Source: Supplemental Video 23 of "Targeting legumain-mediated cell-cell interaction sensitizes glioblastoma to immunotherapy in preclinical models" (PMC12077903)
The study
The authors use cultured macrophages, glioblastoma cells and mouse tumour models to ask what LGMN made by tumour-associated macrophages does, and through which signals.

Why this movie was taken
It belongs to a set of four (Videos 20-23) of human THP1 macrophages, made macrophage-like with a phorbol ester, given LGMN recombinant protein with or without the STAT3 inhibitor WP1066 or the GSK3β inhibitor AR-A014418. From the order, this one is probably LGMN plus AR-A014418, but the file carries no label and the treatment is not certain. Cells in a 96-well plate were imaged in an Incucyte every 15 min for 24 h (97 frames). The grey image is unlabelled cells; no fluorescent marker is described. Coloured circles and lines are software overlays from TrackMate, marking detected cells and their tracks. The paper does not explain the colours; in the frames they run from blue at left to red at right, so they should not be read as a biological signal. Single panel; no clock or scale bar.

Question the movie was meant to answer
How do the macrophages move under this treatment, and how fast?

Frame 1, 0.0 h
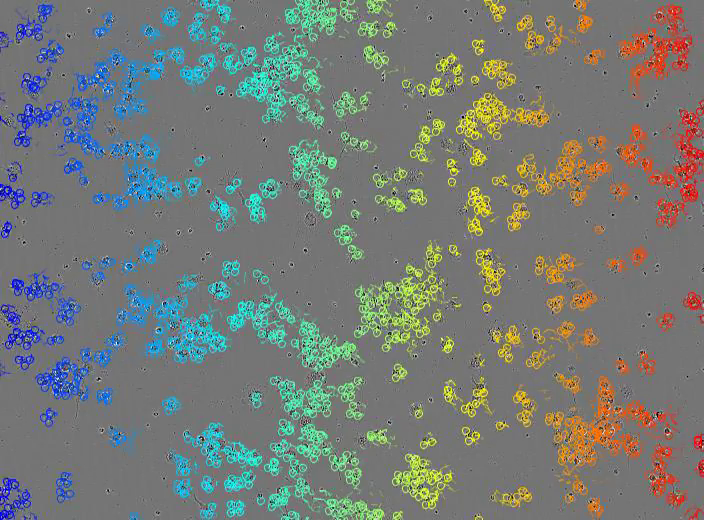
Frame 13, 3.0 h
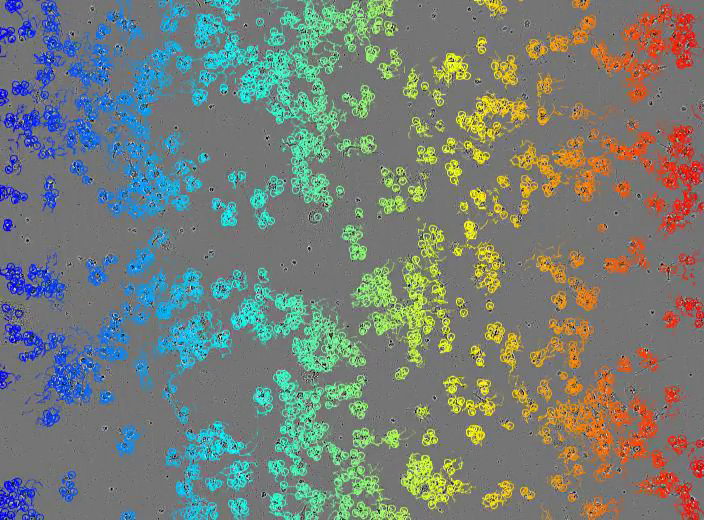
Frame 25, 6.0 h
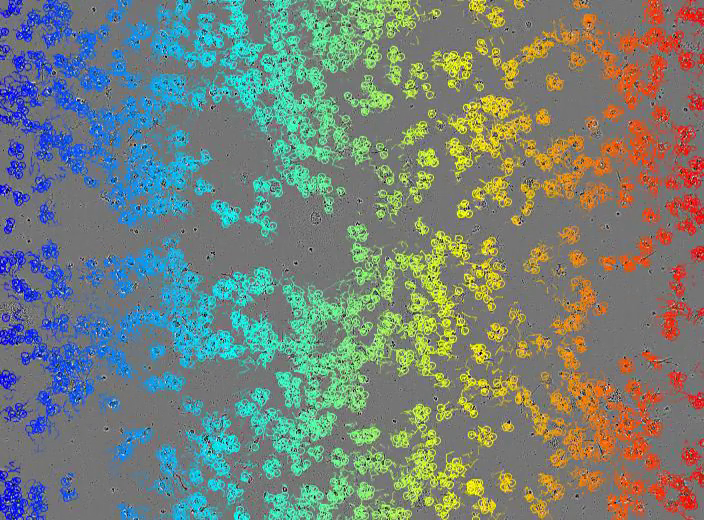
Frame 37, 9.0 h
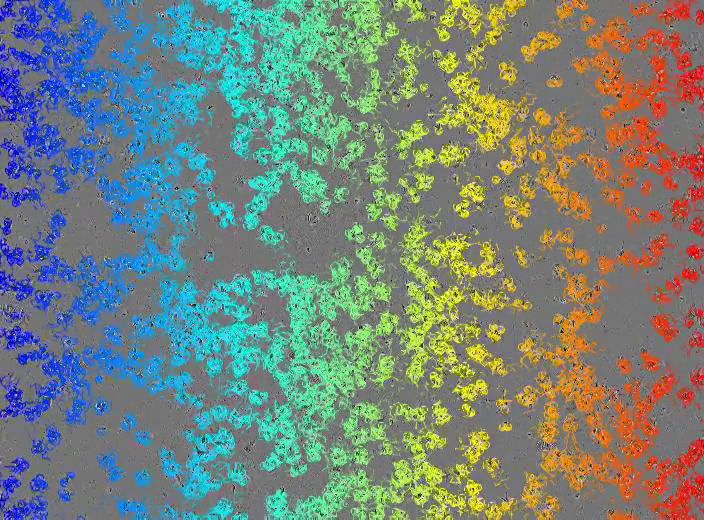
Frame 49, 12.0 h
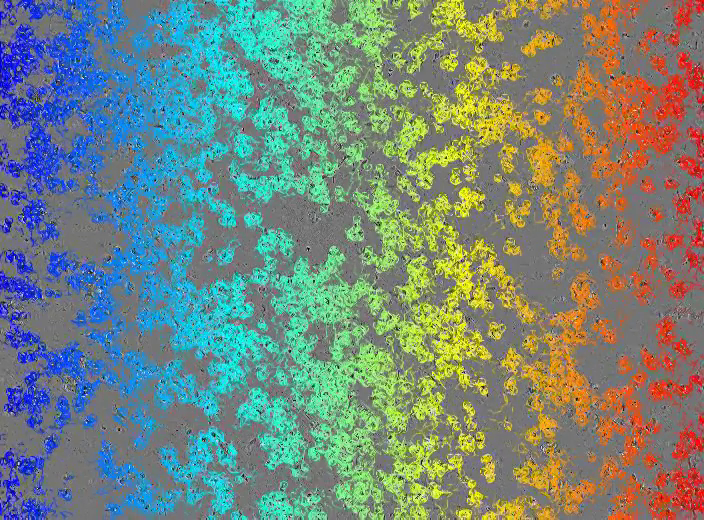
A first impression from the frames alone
The persistent central opening may be held by one very flat, undetected macrophage rather than being empty. A textured body about one cell wide keeps the same position from 0 to 24 h while neighbours rearrange. In several close-ups, roughly 4-11 h, the nearby substrate looks finely granular compared with the smoother bare ground farther away. PMA-treated macrophages can flatten into broad, thin cells, so the body could be the thick centre of a spread cell whose thin margin the tracker does not mark. A matrix or dead-cell deposit, or compressed image noise, could look similar. If a flat cell is there, the gap is occupied and coverage understates the cell area; it could also explain why neighbours fill other gaps first.

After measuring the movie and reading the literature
One flat macrophage probably occupies the central gap
In one movie, the last sizeable gap in a filling sheet of macrophages is probably not bare: grainy ground spreads outward over some hours from a cell-sized body that stays in place, as a very flat cell would, but no stain shows that it is a cell, and whether it keeps neighbours out is untested.

No test here can show that the thing in the gap is a cell: that needs raw images and a nuclear or membrane stain. What follows concerns one gap in one of four movies.

Coloured tracker marks spread from 35% to 92% of the field. One opening near the centre is still unmarked at 24 h and has the largest unmarked disc then, though edge openings were slightly larger at 15, 18 and 21 h. A grainy body about one cell wide lies in it in every sampled frame. For the first 15 h its offset from a debris grain varied by only about 1.5 px.

At time zero the ground around it is nearly as smooth as distant ground. By 5 h it is strongly granular to 24 px, clearly to 32 px, and no rougher than bare ground at 32-40 px. Farther out the later rise is uneven. The zone is the largest grainy unmarked area in its frame in every window tested, 2745 against 474 px at 5 h. A large opening without a body stays smooth. Videos 20-22 gave no equal with a central body, but Video 20 was too crowded to test.

Noise is a real rival. Bare ground coarsens with time, and by 9 h the zone is barely rougher than unmarked ground in its own image column. The zone's texture repeats between frames above null (0.30-0.32 v 0.14), but so does bare ground (0.21 v 0.09). The best evidence is therefore the early outward rise from the body. THP1 macrophages made with phorbol ester are known to become flat and granular. I put a flat, nearly stationary macrophage at about 65%.

Whether it holds the gap open is untested. Ground near the body stayed unmarked from 5 to 18 h in 48-91% of pixels, against 0-15% elsewhere at matched distance from marks. But the patch was chosen because it lasted. Of five grainy openings listed, only this one stayed open to 24 h; the others were small and near overlays. The gap also shrinks to 1203 px. I put exclusion of neighbours at about 30%. Absence of marks is not absence of cells: the body itself is marked in 27% of frames, and ordinary cells carry several circles.

The practical effect is small, since the zone is under 1% of the field. It is a reason to check such gaps before calling them empty. Figure 2C-D plots only migration counts and speed, and the passages read do not mention flat cells. What is new is one probable example of a known cell shape in an unusual place.

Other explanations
1. Compression or display noise, about 13%. For: bare texture rises everywhere; zone equals its column by 9 h; ghost zones in Video 21. Against: starts at the body, limit at 5 h, 6 times the next zone.
2. Deposit, or dead body with settled debris, about 14%. For: body fixed 24 h. Against: zone grows for hours. Its lower correlation than fixed debris (0.30-0.32 v 0.54) does not decide, because its contrast is also lower and noise alone reduces correlation.
3. A dead body with one or more separate thin cells around it, about 8%. Not separable without nuclei.
4. For the causal part only: the gap lasts because local density is low. For: it was already a large opening at the start; ground at the right edge was equally or more open at 15-18 h; smooth openings at (88,230) and (82,443) were more open at 12 h (0.82, 0.81) than the central disc (0.65), though they then filled. Against: distance-matched persistence differs several-fold.
5. Detector effect: low contrast is rejected and compact cells receive several circles, so filling elsewhere may be partly over-detection. Likely true in part; compatible with a flat cell.

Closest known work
Nearest opened: PMC9817155 (passages): THP-1 cells given phorbol ester adhere, take flat and amoeboid or stellate/spindle shapes, and macrophage differentiation brings more size and granularity. Same: flat granular THP-1 macrophages. Differs: stained fixed cells, no timed spreading, no gap. PMC2800192 (opened, passages): phorbol ester then 5 days' rest greatly increases cytoplasmic volume and adherence; population measures, no live tracking. PMC5826964 (opened, one passage, not informative). Abstracts or openings only: PMC6599268 (label-free segmentation is difficult), PMC4398973 and PMC3773336 (contact inhibition of locomotion, in fly blood cells and as a method), PMC9986822 (human multinucleated macrophages). What is left as new: one example of a probable flat cell lying in the last gap of a tracked macrophage layer. The search covered titles and abstracts only.

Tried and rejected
Grainy ground does not in general predict a lasting gap. Of the distinct openings printed in a check (list cut off), five have texture above 4 at f25-33: the central one, (522,23), (342,86), (365,128) and (318,474). Only 1 of 5, the central one, is more than 1% open at 24 h. The other four are small (radius 12-13.5 px) and near overlays, so their texture may be contaminated, but the count stands against the causal claim. A body with grainy surroundings at (255,403), often tracked, lies on ground that later filled.
Window ranking put the zone only in the top 15-25% at f1-16 and top 3-5% from f19. Earlier whole-field texture maps were contaminated by overlays. The first ring script printed nothing and was repeated. Two bare patches in a check were contaminated (SD 10.1 and 4.9) and not used. Not run: a patch-level randomisation of persistence, and quantification of the second body. No size in micrometres (no scale bar) and no treatment effect is claimed.

